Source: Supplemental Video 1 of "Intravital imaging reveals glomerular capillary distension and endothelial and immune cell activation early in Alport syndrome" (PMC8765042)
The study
The authors use intravital multiphoton microscopy of the exposed kidney in anaesthetised mice to examine glomeruli in a mouse model of X-linked Alport syndrome (Col4a5 mutant), a hereditary kidney disease caused by defective type IV collagen, and to test treatments.

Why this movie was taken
It belongs to the acute treatment experiment, in which hyaluronidase (H, a glycocalyx-degrading enzyme, 50 U) is injected i.v. during time-lapse imaging of glomeruli. The mouse is most likely a late-stage (5 months old) Alport male; the frames do not print the genotype. Gray: blood plasma (albumin-Alexa Fluor 680). Green: both FITC-WGA lectin on the endothelial glycocalyx (linear pattern along capillaries) and anti-CD44-Alexa Fluor 488 on immune cells (round single cells). Orange/red: tissue autofluorescence. Red blood cells are unlabelled and look dark in plasma. Single field; on-screen labels read "Baseline" and "H injection". The printed clock runs from 0 to about 12 min 45 s. No scale bar is printed.

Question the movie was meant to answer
What, if anything, happens to the glycocalyx label, the CD44-labelled cells and blood flow in the glomeruli after hyaluronidase injection?

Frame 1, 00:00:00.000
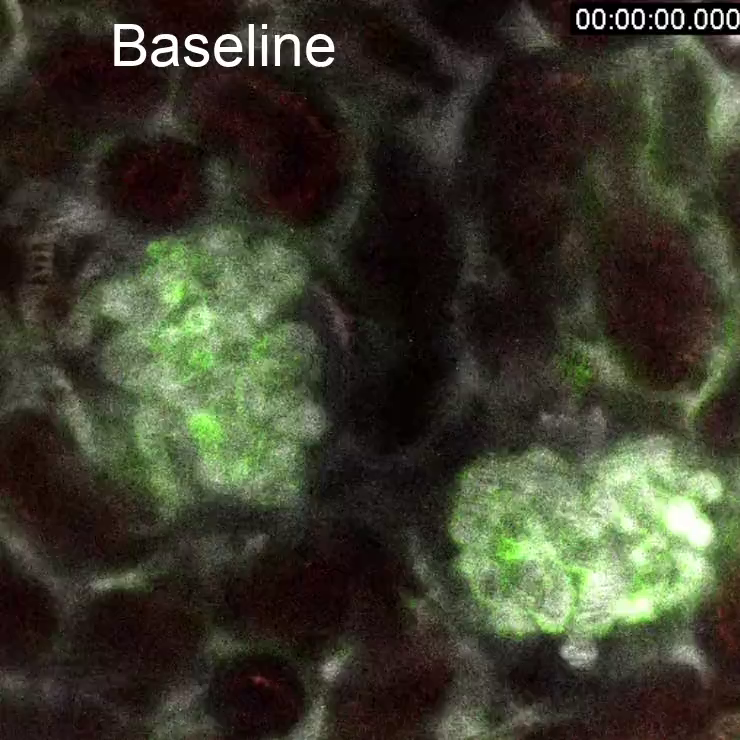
Two glomeruli are filtering blood here, each a tuft of looping capillaries inside a Bowman's capsule, with autofluorescent tubules and plasma-filled peritubular capillaries around them. Fenestrated endothelium, basement membrane and podocytes form the filter; in Alport syndrome the basement membrane lacks its normal α3α4α5 type IV collagen network. The endothelium's sugar-rich glycocalyx, which includes hyaluronan, helps hold back albumin and also influences leukocyte adhesion. CD44 is a hyaluronan receptor, so CD44-bearing immune cells may be tethered to this coat. Other mouse work is divided: this bond helped hold memory T cells in lupus glomeruli (PMC7566710), but not monocytes or neutrophils (PMC10909409). Hyaluronidase will test it here by cutting hyaluronan. WGA binds N-acetylglucosamine and sialic acid on many coat molecules, so it reports hyaluronan loss only indirectly, although hyaluronidase did lower glomerular WGA label in both of those studies.

At baseline both tufts are perfused: albumin-labelled plasma fills most loops, and fine dark streaks in the lower-right tuft fit red cells moving during the scan. WGA outlines some capillary walls there, so labelled glycocalyx is present. Compact patches in both tufts are probably CD44-labelled cells, though the shared channel makes shape the only guide. One peripheral loop of the lower-right tuft is saturated with both labels, perhaps because plasma is pooled there with few red cells; a single frame cannot show stasis. Bowman's space looks dark, so no gross albumin leak is evident, but a small leak could go undetected.

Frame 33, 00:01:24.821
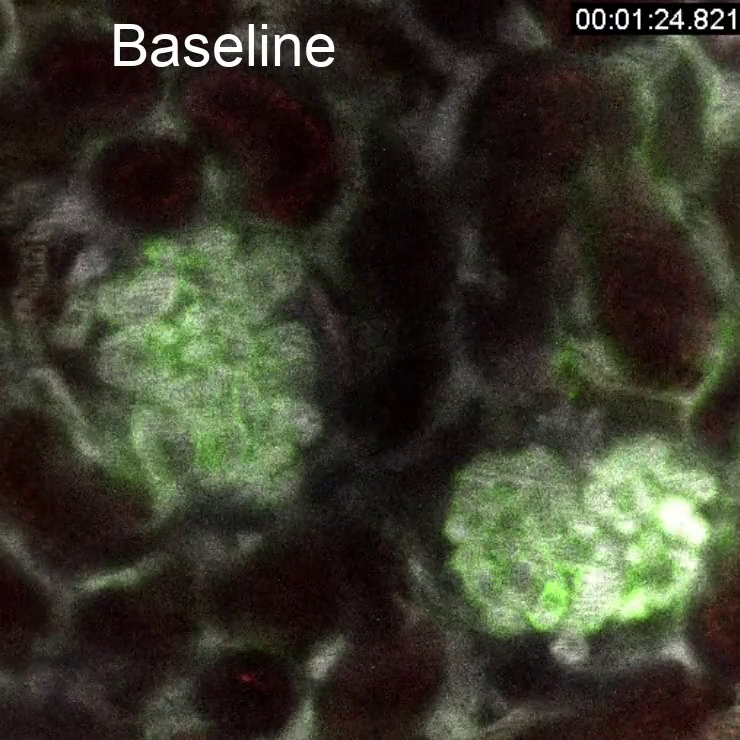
Before any enzyme, CD44-labelled cells come, go and creep along the capillaries while blood keeps flowing. In the upper-left tuft, a compact bright cell holds its place for about 12 s and is gone by 16 s. One in the lower-right tuft is still there at 12 s and much fainter by 28 s. These brief stays suggest leukocytes pausing on the endothelium and then detaching, perhaps through weak CD44–hyaluronan contacts. Another labelled cell appears beside the cleft of the lower-right tuft at about 0:45 and slides nearly two cell diameters into a lower loop by 1:25, where it shows a ring-like profile. A pace of cell diameters per minute is far slower than blood flow, so this cell is probably crawling on the wall. A slight focal shift could also hide or reveal cells, as some loops and tubules change outline.

WGA-labelled walls persist, so the glycocalyx shows no clear loss, and renewed dark streaks indicate moving red cells. The saturated peripheral loop remains bright throughout, which is compatible with sluggish flow there but does not prove it. This spontaneous turnover means later cell loss alone would not prove a hyaluronidase effect.

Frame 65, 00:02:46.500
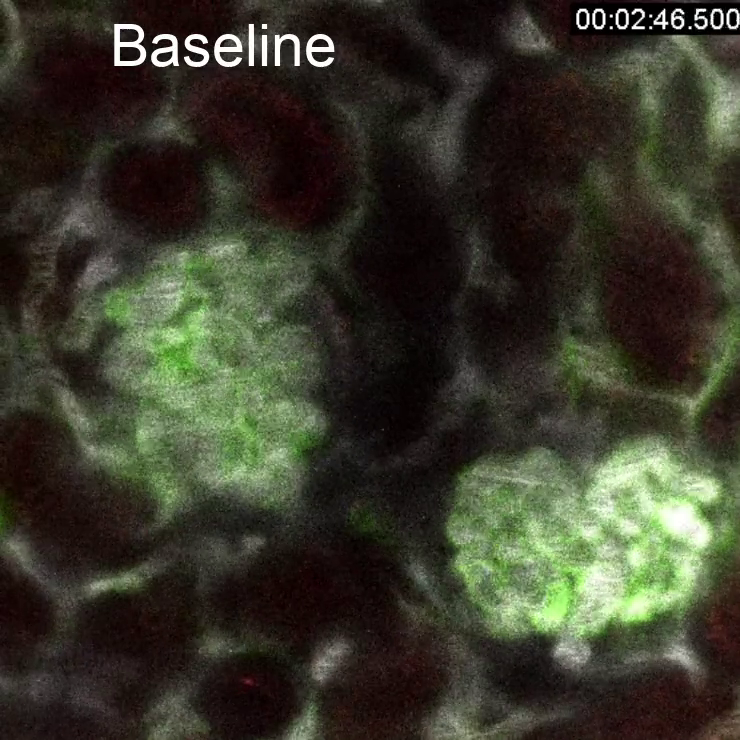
Still before the enzyme, CD44-labelled cells keep exchanging in the upper-left tuft, but one in the lower-right tuft stays put. In the upper-left tuft, a compact round cell appears centrally by 2:18, remains at 2:34 and is no longer distinct at 2:46. A second, at the outer edge of the tuft, follows a similar course, while a third appears on the opposite edge at 2:34 and is still there at 2:46. The ring-like cell in the lower loop of the lower-right tuft persists for the full 80 s and now looks more filled in, so not all stays are brief, as my last note implied. It is probably firmly adherent or lodged in a narrow capillary. The upper-left tuft shifts slightly and its loop outlines change, so focus may account for some arrivals and losses.

Both tufts remain perfused, with fresh streaks from moving red cells, and WGA-labelled walls show no sustained loss. The saturated peripheral loop also persists.

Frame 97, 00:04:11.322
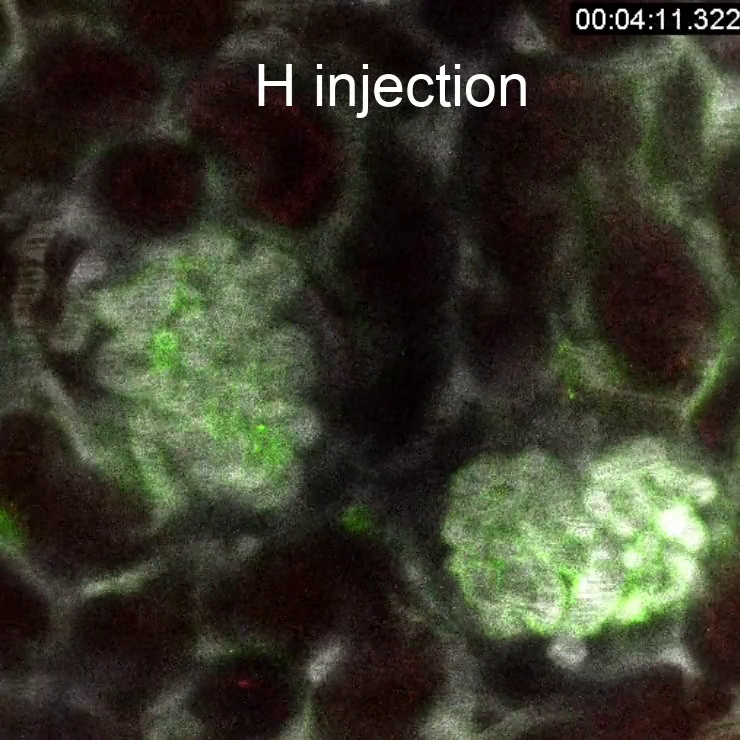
Hyaluronidase is marked as injected from 3:34, and over the next half-minute CD44-labelled cells are both leaving and settling, so no enzyme effect is clear yet. In the lower-right tuft, the ring-like cell stays in its lower loop until about 3:52 and is gone by 3:58, leaving plasma in its place. It had held there for about two and a half minutes, and loss of hyaluronan tethers could have freed it. However, cells also left during baseline: in the upper-left tuft, two at the outer edge at 2:59 were gone by 3:14.

That tuft also keeps cells. A sharp ring-like cell arrests in a central loop at 3:11, starts to fade before the injection label appears and is indistinct by 4:01. Meanwhile a second ring resolves about two cell diameters away from about 3:46 and is still there at 4:11. This may be one cell crawling on or two neighbours, but either way a labelled cell is holding after the injection mark. Another, sharp at the lower outer edge from about 2:59, appears to creep inward from 3:43.

WGA-labelled walls show no measurable loss in either tuft by 4:11. Both tufts remain perfused, red-cell streaks persist, and the saturated loop stays bright. Bowman's space stays dark, so no gross albumin leak has appeared.

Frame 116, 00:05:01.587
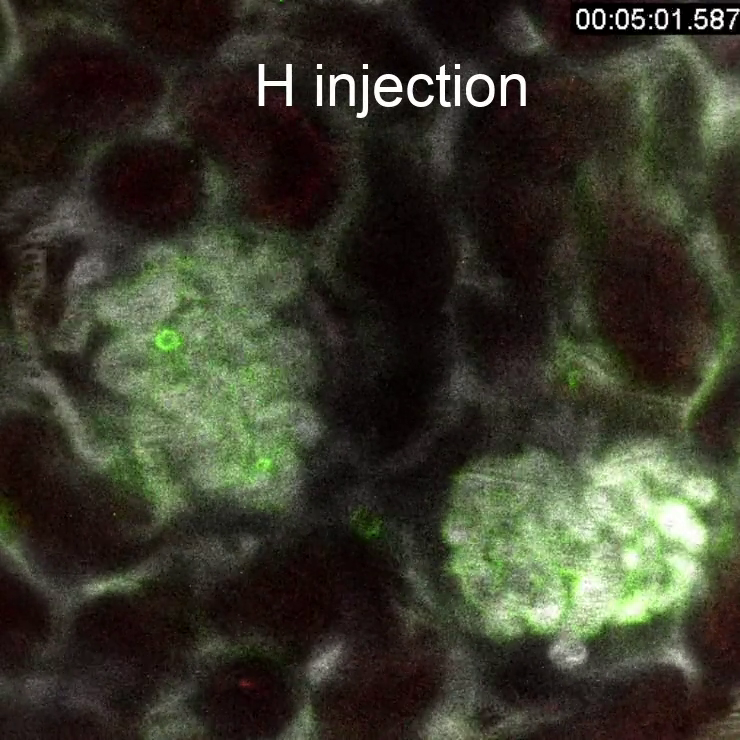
Nearly 90 s after the hyaluronidase label first appeared, at least two CD44-labelled cells are still held in the upper-left tuft, which weakens my earlier suggestion that cells could be letting go. The central cell stays in place from 4:11 to 5:01 and sharpens into a clean ring, as expected for antibody on the cell surface. The cell that left the outer-edge loop creeps on for a little over one more cell diameter and tightens from a diffuse patch into a smaller ring, so it is probably crawling on the wall rather than being carried off by flow. These cells may be held by integrins, lodged in narrow loops, or not yet affected by the enzyme. A slight focal change could explain the sharper rings.

Outside the lower-right tuft, an elongated CD44-labelled cell appears in a single scan at 4:17 and is gone by 4:21, probably passing through a peritubular capillary. A rounder labelled cell in the tissue between the two tufts is still there at 5:01.

Some WGA-labelled lines in the upper-left tuft become less distinct, compatible with glycocalyx loss or refocusing, but the lower-right tuft keeps its labelled walls. Red-cell streaks show flow continuing there, and Bowman's space remains dark.

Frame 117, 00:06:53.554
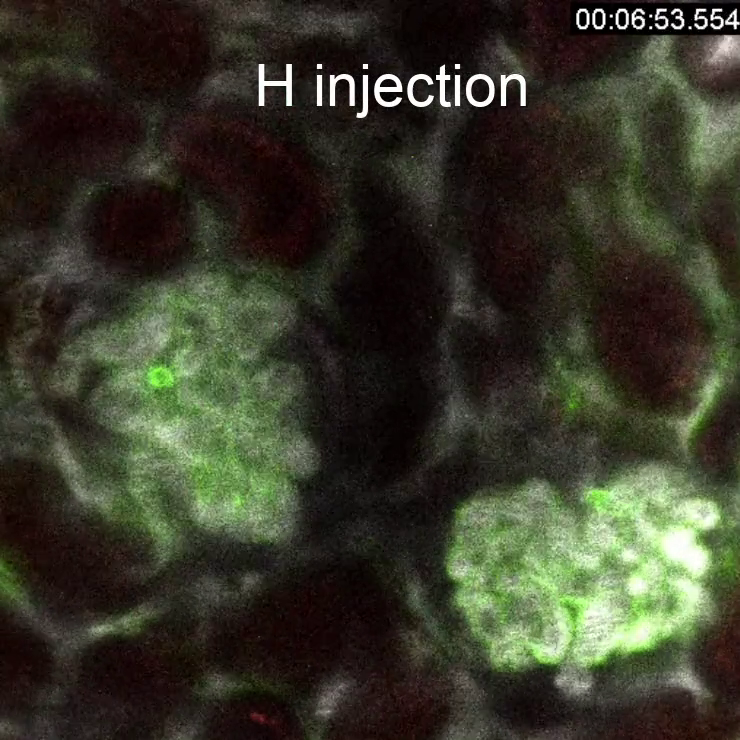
About three minutes after the hyaluronidase label appeared, the enzyme has not cleared all CD44-labelled cells. Nearly two minutes went unrecorded before this frame, yet the central ring-like cell in the upper-left tuft sits in the same place relative to the surrounding loops, so the same cell has probably been held since about 3:46. Such a hold suggests integrin adhesion or lodging in a narrow loop, although CD44 contacts may survive if hyaluronan is only partly digested. The smaller ring near that tuft's lower outer edge is no longer distinct, and neither is the round profile between the tufts. A compact labelled patch now sits in the notch between the lobes of the lower-right tuft, perhaps a newly arrested cell or labelled wall.

WGA-lined walls in the lower-right tuft are at least as clear as before, arguing against wholesale glycocalyx stripping and making refocusing likelier for the earlier fading. The tissue has shifted, so a change of plane could explain these differences. Red-cell streaks still show flow there, the saturated loop persists, and Bowman's space stays dark.

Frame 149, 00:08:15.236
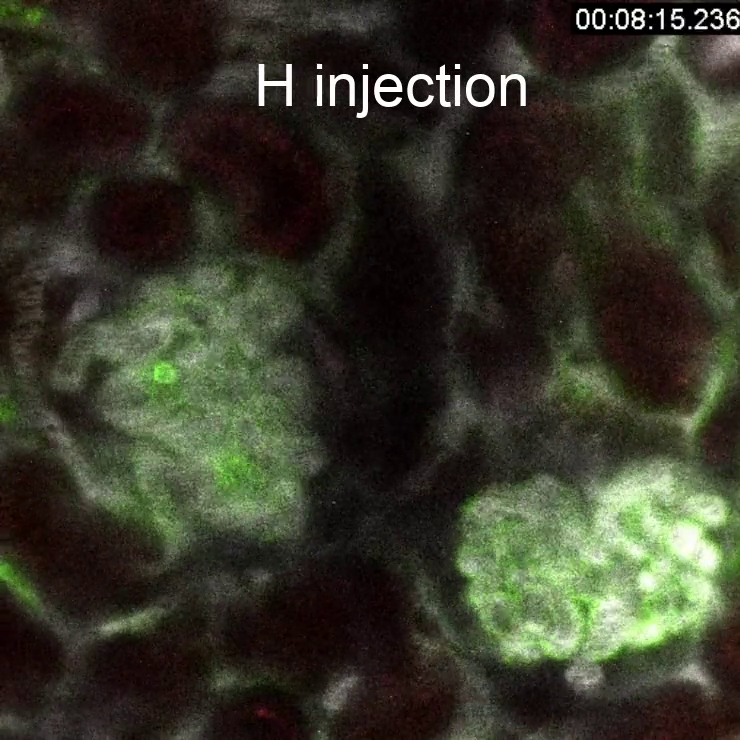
About four and a half minutes after the hyaluronidase label appeared, one CD44-labelled cell still has a firm hold while another has left quickly. The central ring-like cell in the upper-left tuft stays at the same spot among its loops throughout, so its hold now exceeds four minutes. That makes simple dependence on hyaluronan tethers less likely for this cell and favours integrin adhesion or lodging, though incomplete digestion remains possible. The compact patch in the notch of the lower-right tuft is gone by 7:03 and does not return, so it was more likely a briefly arrested cell than labelled wall, as I had left open. Lower in the upper-left tuft, a diffuse labelled patch persists from about 7:00, perhaps a cell just out of focus.

One half of the saturated peripheral loop darkens at about 7:25 and is bright again at the next scan. Red cells probably passed through, so that segment is still perfused, although plasma-filled most of the time. WGA still lines walls in the lower-right tuft; slight softening in its left lobe could be gradual shedding or tissue drift. Red-cell streaks persist there and appear in a vessel beside the other tuft, so flow continues. Bowman's space remains dark.

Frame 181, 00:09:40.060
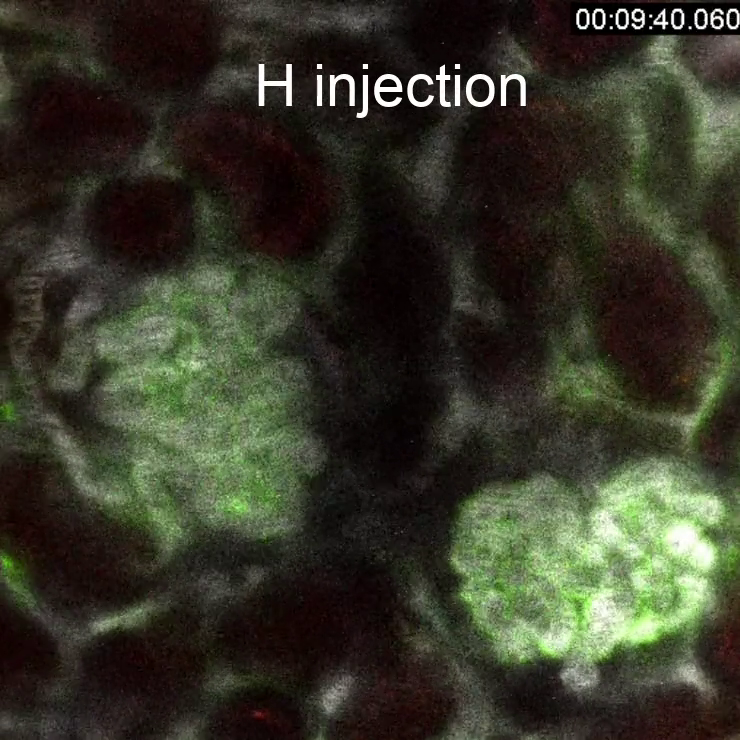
About five minutes after the hyaluronidase label appeared, the upper-left tuft releases its long-held CD44-labelled cell. The central ring-like cell loses its ring shape and smears along its loop by 8:40 and is gone at the next scan, 8:43, so it held for nearly five minutes and then left within seconds. This weakens my case for an enzyme-resistant hold: gradual hyaluronan loss could have freed it, but so could ordinary detachment or dislodging by flow, and a single late departure cannot separate these. A focal shift seems less likely, as the surrounding loops remain recognisable.

Arrest has not stopped, however. A rounder, paler profile, probably a different cell, appears at 9:12, persists at 9:27 and is no longer distinct at 9:40. It sits in the same neighbouring loop that caught cells at 2:08 and 3:11, so this loop goes on trapping cells after the enzyme, perhaps because it is narrow. Near the tuft's lower edge, a small spot, faint since about 8:24, is also becoming more distinct.

In the lower-right tuft, WGA-lined walls look softer by 9:40, perhaps through partial shedding or drift, but labelled walls remain. Red-cell streaks persist, as does the saturated loop, and Bowman's space shows no gross albumin leak.

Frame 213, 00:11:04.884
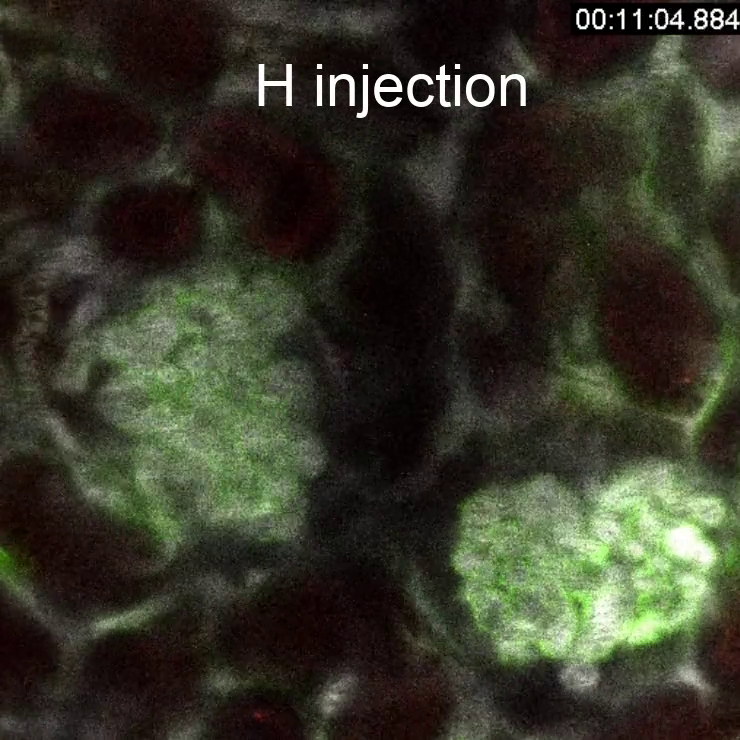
About seven minutes after the hyaluronidase label appeared, the upper-left tuft loses its last distinct CD44-labelled cell. A compact spot near the tuft's lower edge stays in place from 9:40, is sharp from about 10:00 to 10:40, fades by 10:55 and is gone at 11:04. Since it was faintly present from about 8:24, it probably held for some two and a half minutes, a stay much like that of the lower-right cell that left soon after the injection mark. The central loop that has caught cells before does so again, but only for a few seconds at a time, at 10:08, 10:30 and 10:42, so cells were still arriving or coming into focus.

Emptying of this tuft would fit weakened CD44–hyaluronan tethering, but brief stays like these also occurred before the enzyme. Some loop outlines there have shifted, so a change of plane may contribute to the fading.

In the lower-right tuft, WGA still lines walls, especially between the lobes and around the right-hand loops, so the earlier softening has not become progressive stripping. Hyaluronan could still be lost without removing all WGA-binding sugars. Red-cell streaks show continuing flow, the saturated loop persists, and Bowman's space remains dark.

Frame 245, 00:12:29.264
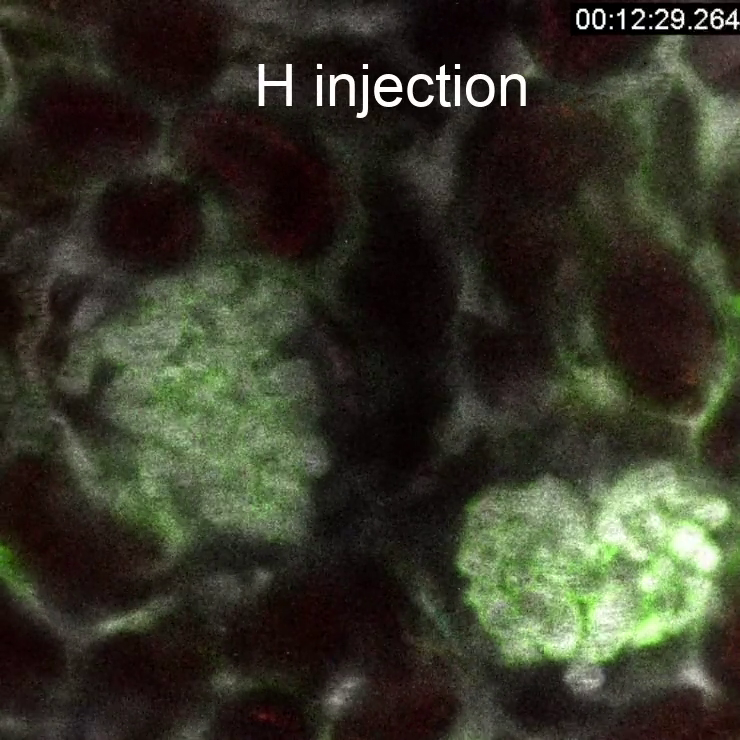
Nearly nine minutes after the hyaluronidase label appeared, the upper-left tuft still has no firmly held CD44-labelled cell, although blood keeps flowing through it. A small bright patch at its upper outer edge is visible only at 11:17 and gone by the next scans, perhaps a cell touching the wall briefly. With no new long hold in over a minute, reduced CD44–hyaluronan tethering is plausible. However, arrivals were irregular at baseline, and without a vehicle control this tuft cannot separate an enzyme effect from chance or drift.

In the lower-right tuft, WGA still marks the cleft between the lobes and the right-hand loops, and the label relative to plasma is no lower than at baseline in either tuft, so lectin-binding glycocalyx largely survives; hyaluronan itself remains unmeasured. Changing red-cell streaks between the lobes show that flow persists. The saturated loop resolves at times into two adjoining bright profiles, probably neighbouring capillary segments separated by a slight focal change; its brightness flickers, which fits occasional red cells rather than a sealed, stagnant loop. Bowman's space shows no clear rise in albumin signal, so no gross barrier failure is evident.

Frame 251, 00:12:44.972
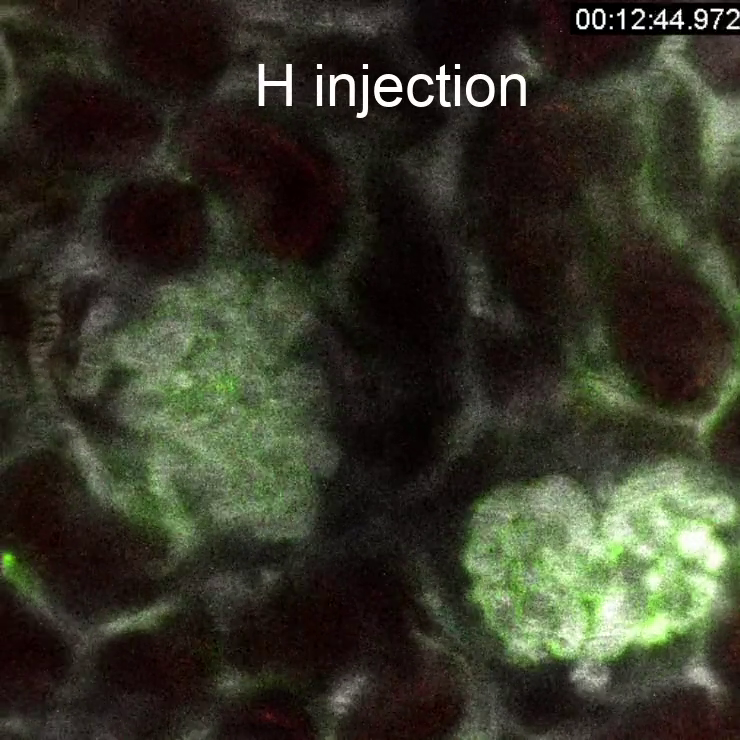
About nine minutes after the hyaluronidase label appeared, both glomeruli are still perfused and the upper-left tuft holds no sharply outlined CD44-labelled cell. A faint labelled patch brightens near its centre from about 12:30, perhaps a new arrival or one coming into focus. In the lower-right tuft, a loop beside the cleft fills with bright plasma at 12:32 and has dimmed by 12:35, probably as a red-cell-poor stretch of blood passed through. The saturated peripheral loop shows the reverse pattern, staying plasma-bright and darkening in part only now and then, which makes red-cell-poor flow there likelier than stasis. Ladder-like dark streaks in the vessel beside the upper-left tuft lie in new positions at every scan, so red cells are moving there too.

WGA still lines the cleft and right-hand loops, so this dose has not grossly stripped the lectin-binding glycocalyx here within this time, whatever happened to hyaluronan. Bowman's space stays dark. A compact bright spot tops a labelled stretch of peritubular vessel at 12:44; that stretch has stayed labelled since before the injection mark, so it may be a lasting adherent cell or vessel wall rather than a new arrival.

Overall, CD44-labelled cells become scarce after hyaluronidase while flow continues, but baseline turnover, the long hold that outlasted the injection and the lack of a vehicle control leave the cause open.

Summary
Blood flows through two glomerular tufts, whose endothelium, basement membrane and podocytes retain albumin. The endothelial glycocalyx contributes to this barrier and can bind CD44-bearing leukocytes through hyaluronan. Before hyaluronidase, CD44-labelled cells already turned over: several in the upper-left tuft came and went within about 30 s, while one in the lower-right tuft crept into a lower loop by 1:25 and held there. The injection label appears at 3:34, and that cell was gone by 3:58.

In the upper-left tuft a ring-like cell settled in a central loop at about 3:46, just after the label appeared, and stayed until 8:40, then left within one scan; the interval from 5:01 to 6:53 was not recorded. Another crept inward from the outer edge between 3:43 and 5:01. Brief arrests continued, a spot near the lower edge left by 11:04 after some two and a half minutes, and no firmly held cell followed through 12:44. WGA continued to mark walls in the lower-right tuft. Red-cell streaks showed continuing flow, and Bowman's space stayed dark, so no gross albumin leak appeared.

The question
The movie answers partly. Flow clearly continues: both tufts remain plasma-filled, and red-cell streaks persist in the lower-right tuft at 4:11, 6:53 and 12:44, although speed was not measured. CD44-labelled cells become scarcer in the upper-left tuft: patches at 0:00, a ring at 4:11 and 6:53, and no distinct cell at 11:04 and only a faint patch at 12:44. This fits release by hyaluronidase, but baseline turnover, tissue movement and the lack of a vehicle control leave the cause open, and the longest hold began after the injection mark. Other mouse work is divided: hyaluronidase removed about 40% of glomerular memory T cells within an hour in lupus (PMC7566710), yet did not change monocyte or neutrophil retention (PMC10909409). The glycocalyx shows no clear loss: label relative to plasma ends no lower than at baseline in either tuft, and the lower-right tuft keeps WGA-lined walls. WGA does not measure hyaluronan directly, and nine minutes may be too short; the lupus study measured lower WGA at one hour.

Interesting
1. CD44-labelled cells stay for a few seconds, about two and a half minutes, or nearly five minutes, and some creep along the wall at roughly one to two cell diameters per minute. For comparison, neutrophils in uninflamed mouse glomeruli stay about 3.5 min and monocytes about 17 min (PMC10909409). The range may reflect weak tethering versus integrin adhesion, or different cell types. The difference is fairly clear, its mechanism uncertain. Tracking typed cells in three dimensions with integrin blockade, CD44 blockade or vehicle would test it.

2. One peripheral loop of the lower-right tuft stays plasma-bright, but half of it darkens for a single scan at about 7:25. It is probably a red-cell-poor segment that is still perfused rather than blocked. Fast line scans and a photobleached or newly injected plasma tracer would measure exchange there.

3. One central loop of the upper-left tuft catches cells repeatedly, before the enzyme (2:08, 3:11) and after it (9:11, 10:08). The recurrence is clear; whether the loop is narrow, branched or unusually adhesive is unknown. Measuring its lumen in three dimensions and staining for adhesion molecules would separate these.

